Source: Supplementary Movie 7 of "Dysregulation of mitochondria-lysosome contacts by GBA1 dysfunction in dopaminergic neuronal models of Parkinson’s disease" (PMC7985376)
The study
The authors film mitochondria and lysosomes in living human midbrain dopaminergic neurons grown from induced pluripotent stem cells, and test whether a Parkinson's-linked mutation in GBA1, which encodes the lysosomal enzyme GCase, affects how the two organelles interact.

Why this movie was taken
It is the control of a pair. The neuron comes from a Parkinson's patient line (heterozygous GBA1 84GG) whose mutation was corrected by CRISPR; the companion movie shows uncorrected patient neurons. Mitochondria are red (Mito-RFP) and lysosomes green (Lyso-GFP). Single panel: a small, strongly magnified confocal crop in the centre of a black frame. A white arrow marks the site the authors followed; its style differs between the first and last frames. Frames are 2 s apart; the printed clock runs from 00:00 to 01:18 (min:s). Scale bar 500 nm. The part of the neuron shown is not stated.

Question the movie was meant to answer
How do a lysosome and neighbouring mitochondria behave relative to each other over time in a corrected control neuron?

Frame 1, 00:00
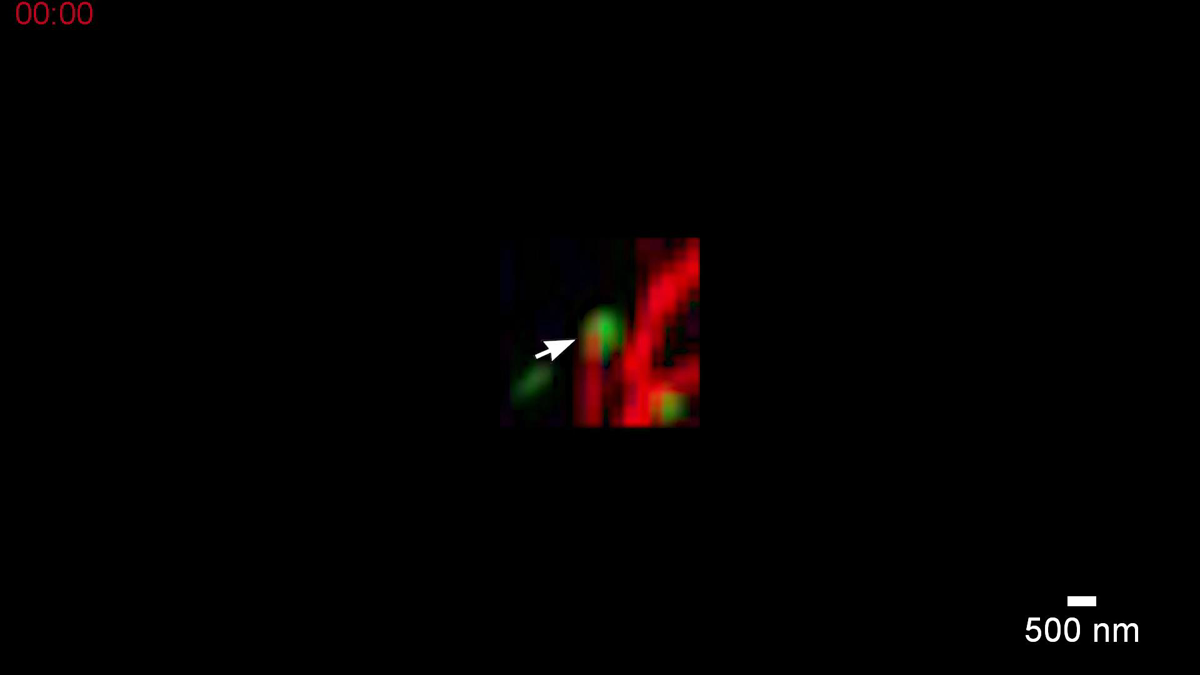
In this corrected neuron, a lysosome sits against the end of a slender mitochondrion, at the site the authors marked. The mitochondrion's Mito-RFP runs up one flank of the lysosome for about 0.7 µm, nearly its whole length, and overlaps roughly a quarter to a half of its outline, which is about 0.8 µm across. A thicker, branched mitochondrion passes close on the other side. A second lysosome overlaps the mitochondria near the branch, and a fainter, elongated one lies clear of any labelled mitochondrion.

Lysosomes degrade macromolecules, with GCase breaking down glucosylceramide, and mitochondria supply ATP and buffer calcium. In other cell types, the two organelles form transient contacts across a gap of about 10 nm without fusing. GTP-bound Rab7 on the lysosome promotes tethering. The mitochondrial protein Fis1 recruits TBC1D15, which drives Rab7 to hydrolyse its GTP and so lets the pair separate [PMC11772484]. Such contacts can mark mitochondrial fission sites and allow exchange of calcium and lipids.

With GBA1 repaired, the movie asks how long this pair stays together, as a baseline for the mutant neuron. The overlap is consistent with a contact, but light microscopy cannot resolve the gap, so chance proximity or early mitochondrial engulfment remains possible. Staying together, moving together or separating will be more informative than this one frame.

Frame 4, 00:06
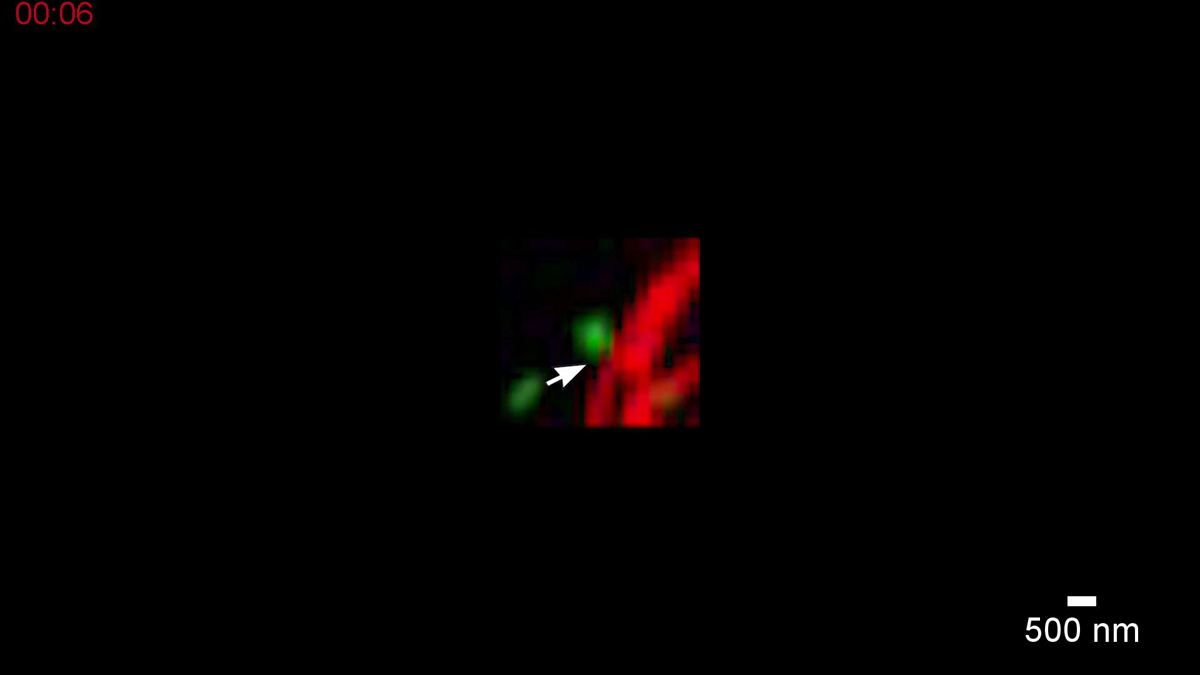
The lysosome and the slender mitochondrion are starting to come apart. Their overlap persists to 00:04, then is largely lost by 00:06: Lyso-GFP now forms a rounded spot with little Mito-RFP in it. The lysosome has shifted about 0.2 µm away from the thicker mitochondrion, while the slender one has drawn back and leans toward that neighbour. Movement in different directions suggests that any tether is loosening, perhaps through Rab7 GTP hydrolysis, with motors or cytoskeletal tension pulling the organelles apart. The lost overlap also weakens the engulfment idea.

Release is not yet complete, because the lysosome's lower edge still lies close to both mitochondria. The lysosome near the branch has dimmed and the elongated one has brightened and become more compact, so a slight focus change could explain some of the lost overlap. The first three images look identical and may be repeats, so the apparent 2 s step does not give a reliable separation speed.

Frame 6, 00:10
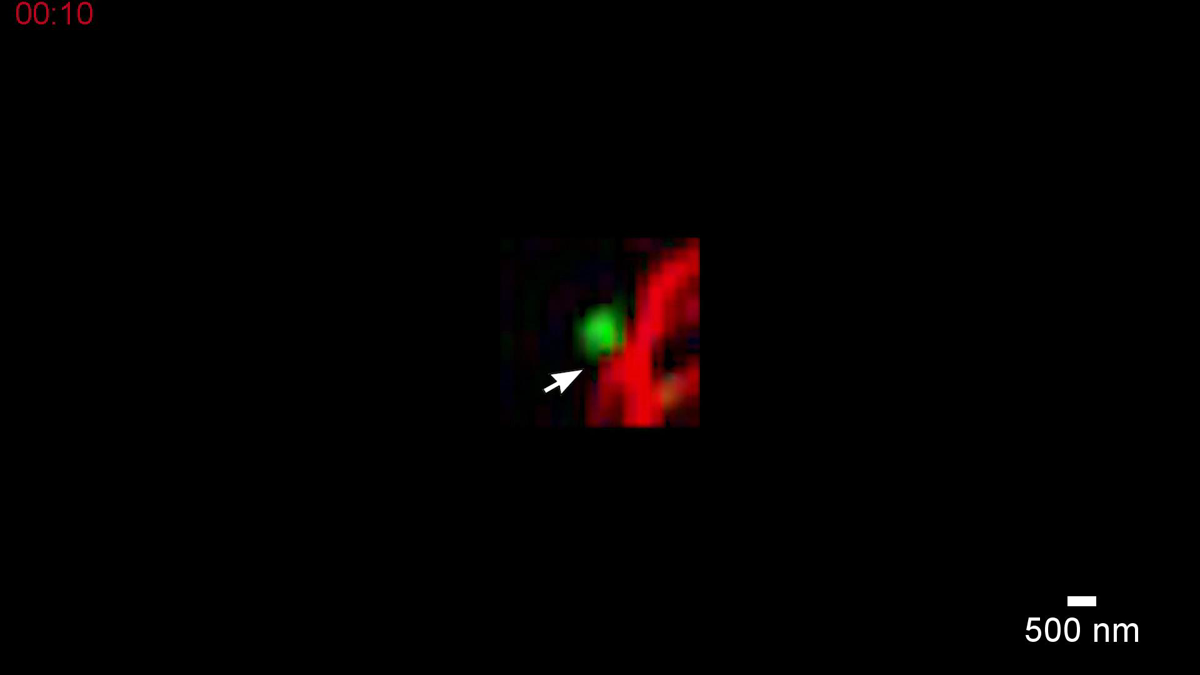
The marked lysosome stays beside the mitochondria instead of leaving. It moves only about 0.15 µm, slightly back toward them, and its lower edge still meets the place where the slender and thicker mitochondria converge. The separation suggested at 00:06 has therefore stalled, and may have been partial slippage or a focus change rather than tether release. A remaining tether would explain this, but so would a lysosome simply pausing without active motor transport.

The mitochondria are rearranging around it. The slender one's upper end now merges with the thicker one's outline, while its shaft stays visible, dimmer, in its original place below the lysosome. The thicker one becomes steeper: its edge level with the lysosome draws back by about 0.15 µm, while its upper arm shifts slightly toward the lysosome's side. Fusion and simple overlap look the same at this resolution.

The elongated lysosome, clear of mitochondria, fades and appears displaced by roughly 0.5 µm at 00:08, then is gone by 00:10. It probably travelled out of the focal plane; bleaching is unlikely because the marked lysosome brightens meanwhile. That contrast fits restraint of the marked lysosome, but two organelles cannot establish it.

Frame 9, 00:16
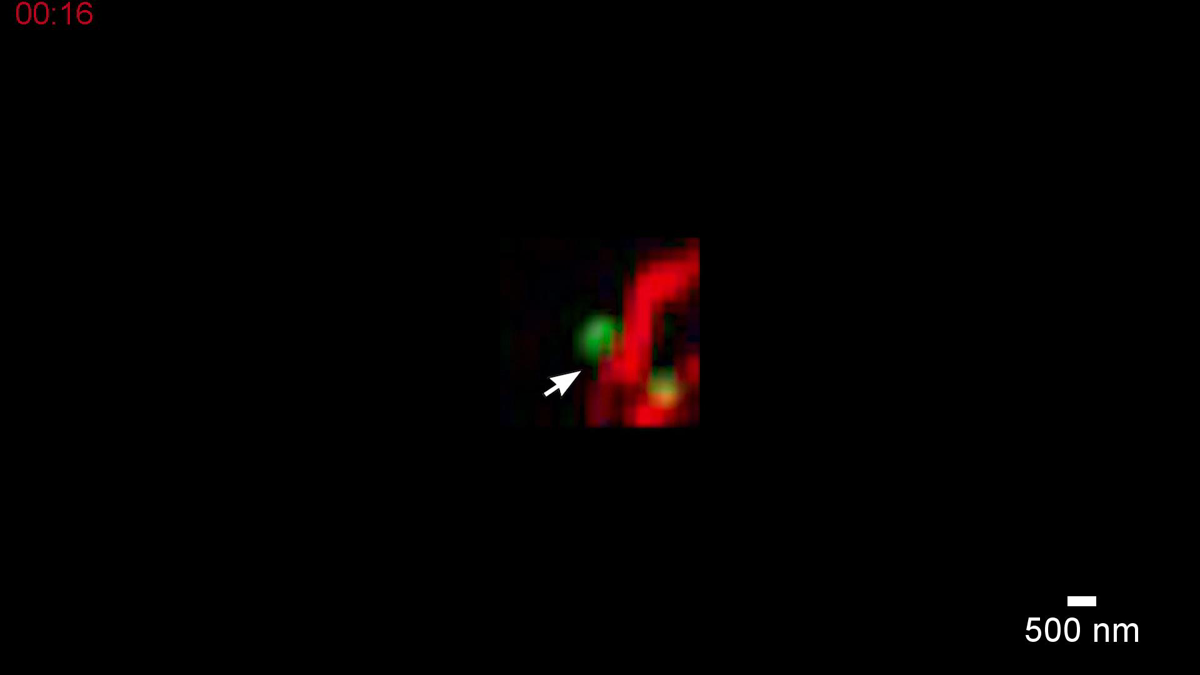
The marked lysosome keeps its place while the thicker mitochondrion reshapes beside it, so 10 s after the apparent separation the two still have not parted. The lysosome ends only about 0.1 µm from its 00:10 position, with small back-and-forth steps between, and at 00:14 their edges overlap slightly. By 00:16 the mitochondrion's edge has moved about 0.2 µm toward the lysosome; its arm stands upright alongside and bends sharply just beyond it, probably under motor or cytoskeletal forces. Staying close while the mitochondrion moves favours a persisting tether, although crowding could also hold them together. The slender mitochondrion's shaft is still in place below the lysosome, dimmer than at 00:06.

The lysosome near the branch becomes brighter and more compact, still overlapping Mito-RFP. Because the marked lysosome dims meanwhile, a tilt or focus shift probably contributes. The thicker mitochondrion also looks fainter between the two lysosomes at 00:16; this could be a constriction, but one frame cannot show fission.

A faint lysosome appears far from the mitochondria only at 00:12, fitting a mobile, unattached organelle, perhaps the one lost earlier.

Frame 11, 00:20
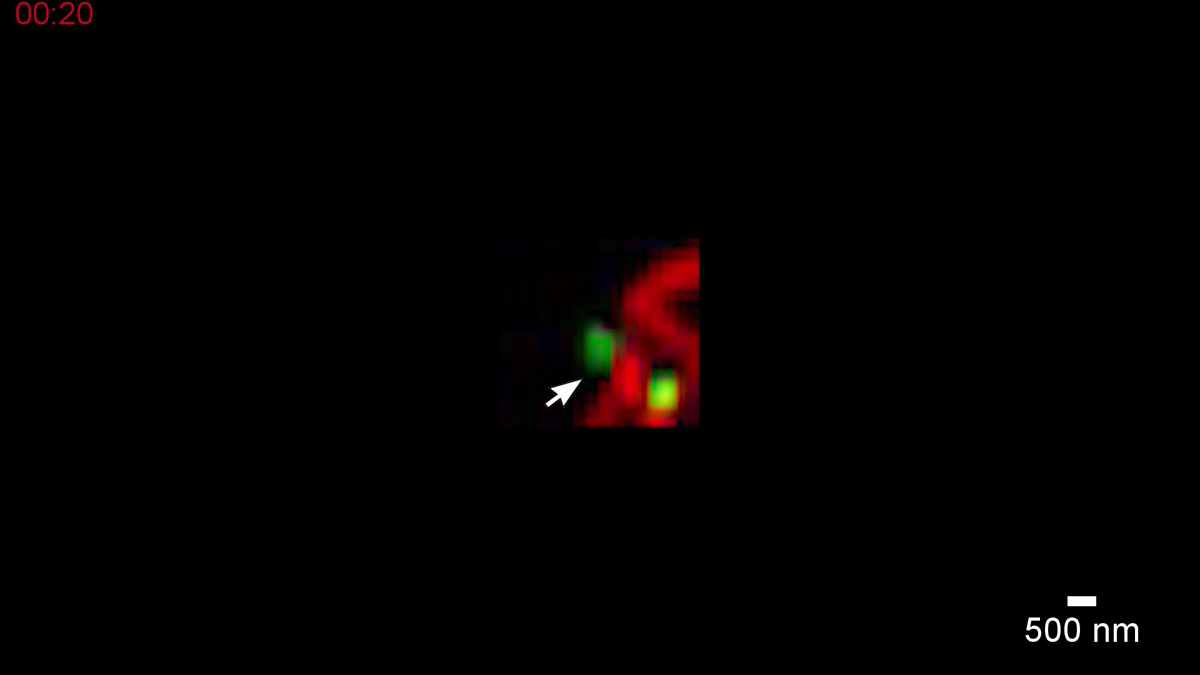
The thicker mitochondrion abruptly changes shape beside the marked lysosome, and the lysosome still does not leave. Until 00:18 its arm remains upright and continuously bright, while the slender mitochondrion shows as a separate shaft nearby. By 00:20 the upper arm has curled into a hook opening away from the lysosome, and Mito-RFP falls to about half between this hook and a short, bright segment still touching the lysosome. The lysosome slips only about 0.15 µm toward that segment, so it stays with the lower part while the upper part bends away, which fits a local tether.

The dim stretch lies right at the lysosome, as expected if Drp1 were dividing the mitochondrion at a contact. However, signal still bridges it and one frame cannot establish fission: the linking stretch may have bent partly out of focus, or two overlapping mitochondria may have moved apart. Mito-RFP also runs obliquely from the slender shaft up to the bright segment, so the segment could be the slender mitochondrion's end. The dim stretch is nearer the marked lysosome than the faint spot noted at 00:16, so it does not confirm a constriction there.

The second lysosome brightens again and still overlaps Mito-RFP, so a focus shift remains likely.

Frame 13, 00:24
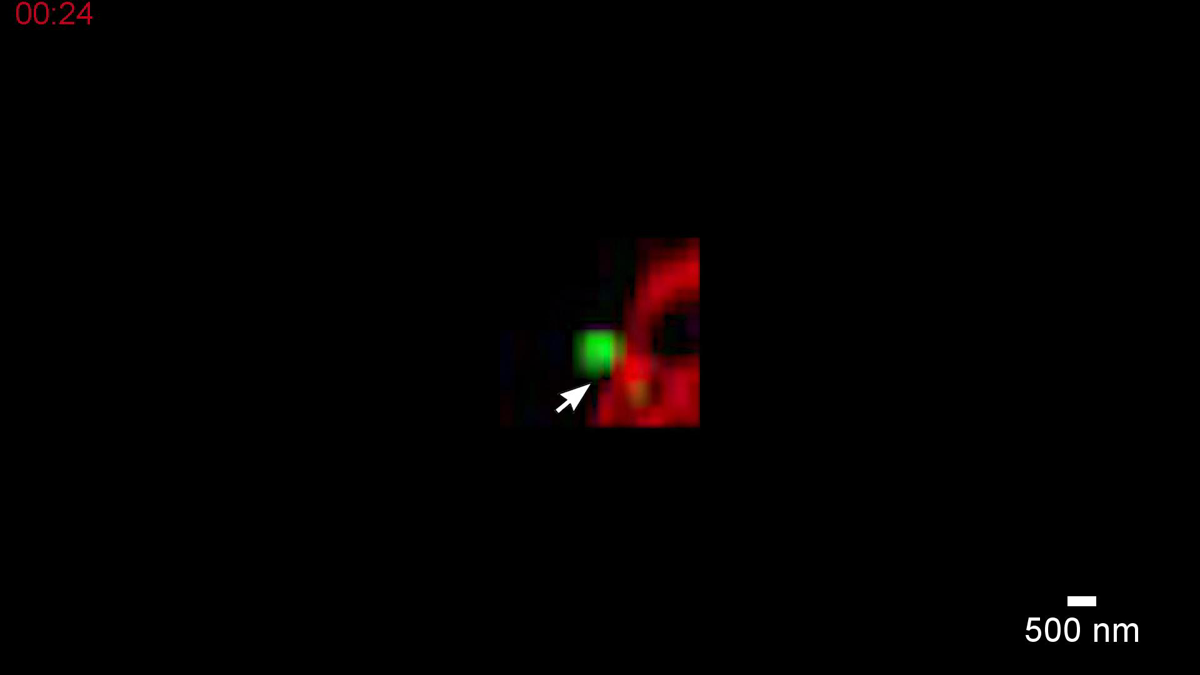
The link between the hooked arm and the segment at the marked lysosome strengthens again, so the dimming at 00:20 was probably not lasting fission. By 00:22 a strand of Mito-RFP, about half as bright as the segment, joins them, and at 00:24 the arm opens into a smooth arch still joined below. A linking stretch that bent partly out of focus and returned explains this more simply than division and refusion within about 2 s, though overlap could still mimic continuity.

The marked lysosome moves barely 0.1 µm through this reshaping, keeping its edge against the mitochondrion at about the same site. That adds to the case for a tether, but confinement would look similar. Its brightening is probably a focus change.

The second lysosome, bright at 00:22, is gone by 00:24, while Mito-RFP still fills its site. It probably left the focal plane. A fainter Lyso-GFP spot appears at 00:22 between it and the marked lysosome and remains over the mitochondria, more likely another lysosome than the same one relocated, since both are visible together at 00:22.

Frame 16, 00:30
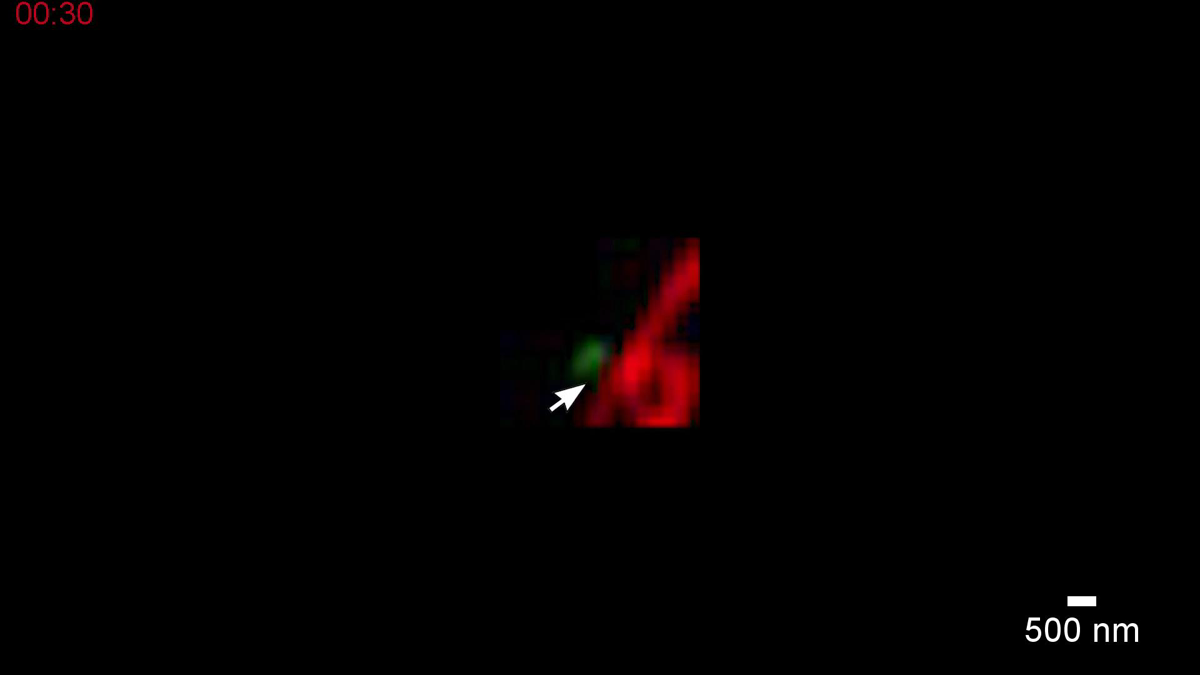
The marked lysosome and the thicker mitochondrion now seem to be loosening their association. Until 00:28 the lysosome keeps its edge against that mitochondrion, with slight overlap at 00:26. By 00:30 the mitochondrion's arched arm has straightened into a slanting rod that leans away, while the lysosome has shifted only about 0.2 µm, leaving a dark gap of little more than 0.1 µm between them. The mitochondrion's reshaping therefore opens much of the gap, probably under motor or cytoskeletal pull, and a tether at this site may be giving way.

The lysosome also flattens at 00:28 and then shrinks and dims sharply while Mito-RFP stays bright. It is probably moving out of the focal plane independently of the mitochondria, which would fit release, but its dimmer edge also exaggerates the gap. The slender mitochondrion, leaning into its neighbours since 00:20, separates again by 00:30 as a faint shaft in its earlier place, ending close below the lysosome. The original pairing may therefore persist, and this is not a confirmed detachment.

The lower mitochondria now outline a loop, either one curled mitochondrion or several overlapping. The small Lyso-GFP spot over them is gone by 00:26, so that association, if real, was brief in this plane.

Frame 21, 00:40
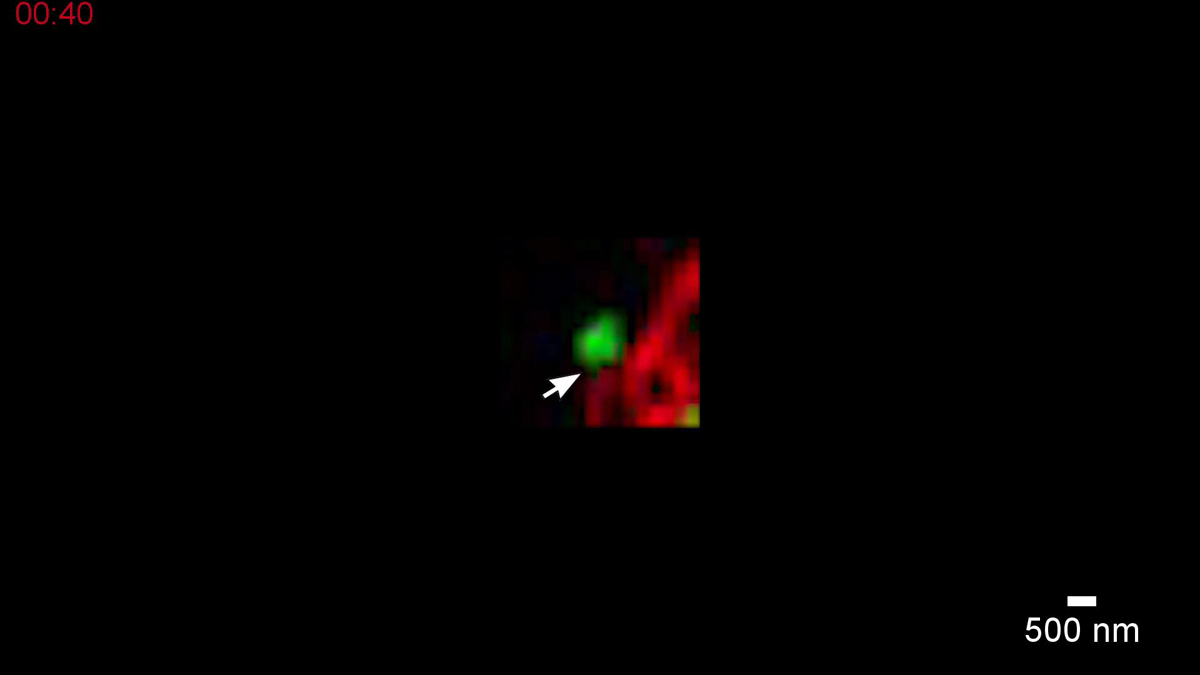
The marked lysosome returns to view beside the mitochondria, so the release suspected at 00:30 has not been completed. Lyso-GFP is faintest at 00:32 and then recovers, which fits a dip out of the focal plane rather than departure. By 00:34 the narrow gap has closed, and at 00:36–00:38 the lysosome's lower edge overlaps the upper end of the faint, slender mitochondrion, as in the first frame. A tether that survived the excursion would explain this, but so would re-contact or confinement.

By 00:40 the lysosome is brightest, about 0.3 µm from its 00:30 position, and a dark gap separates it from the thicker mitochondrion's upper arm, while its lower edge stays close to the slender one. It may be slipping along the mitochondria or beginning to leave.

The lower mitochondria keep their loop and its opening becomes very distinct by 00:38–00:40, so this is a lasting arrangement, although one curled mitochondrion and several overlapping ones still look alike. The upper arm fades near the loop at 00:36–00:38 but looks joined again at 00:40, which argues against fission. Another lysosome now overlaps the loop's far side.

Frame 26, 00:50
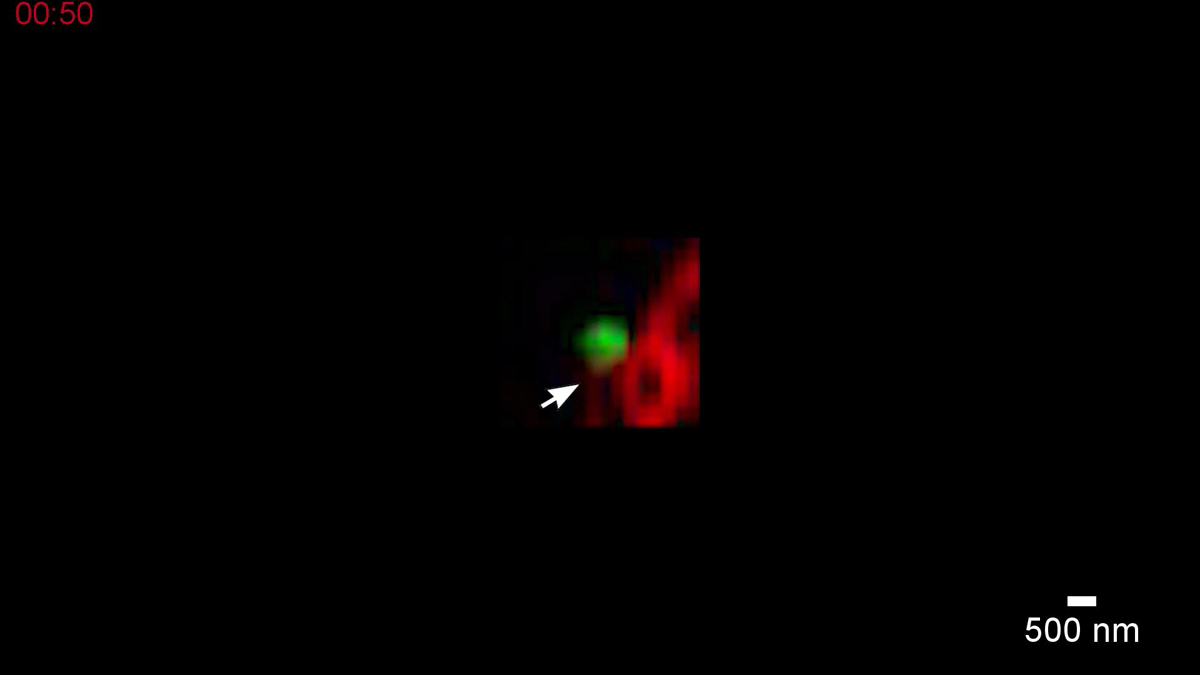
The marked lysosome stays with the mitochondria for the whole interval, so the possible departure raised at 00:40 did not follow. It drifts only about 0.15 µm, toward them. From 00:44 its lower edge meets the upper end of the slender mitochondrion, the one it overlapped at 00:00 and still in nearly the same place, and by 00:48–00:50 that edge contains weak Mito-RFP as well as Lyso-GFP. The original pair has probably settled back into close apposition, by a persisting tether or by renewed contact. The mitochondrial arm and loop are also unusually still, however, so this quiet spell tests a tether less than the earlier reshaping did. The slender shaft fades meanwhile, more than its neighbours do, so it may be leaving the focal plane, and vertical movement may contribute to the overlap.

The loop keeps its outline, with the upper arm joined to it like a tail. Its opening is sharpest at 00:42–00:44 and partly fills by 00:46–00:50, probably through a small tilt or focus change. A curled mitochondrion remains plausible, though overlapping ones could still produce this shape.

The lysosome on the loop's far side brightens at 00:42 and is gone by 00:44, a much briefer association in this view, although it lies at the crop's edge and may simply have moved out.

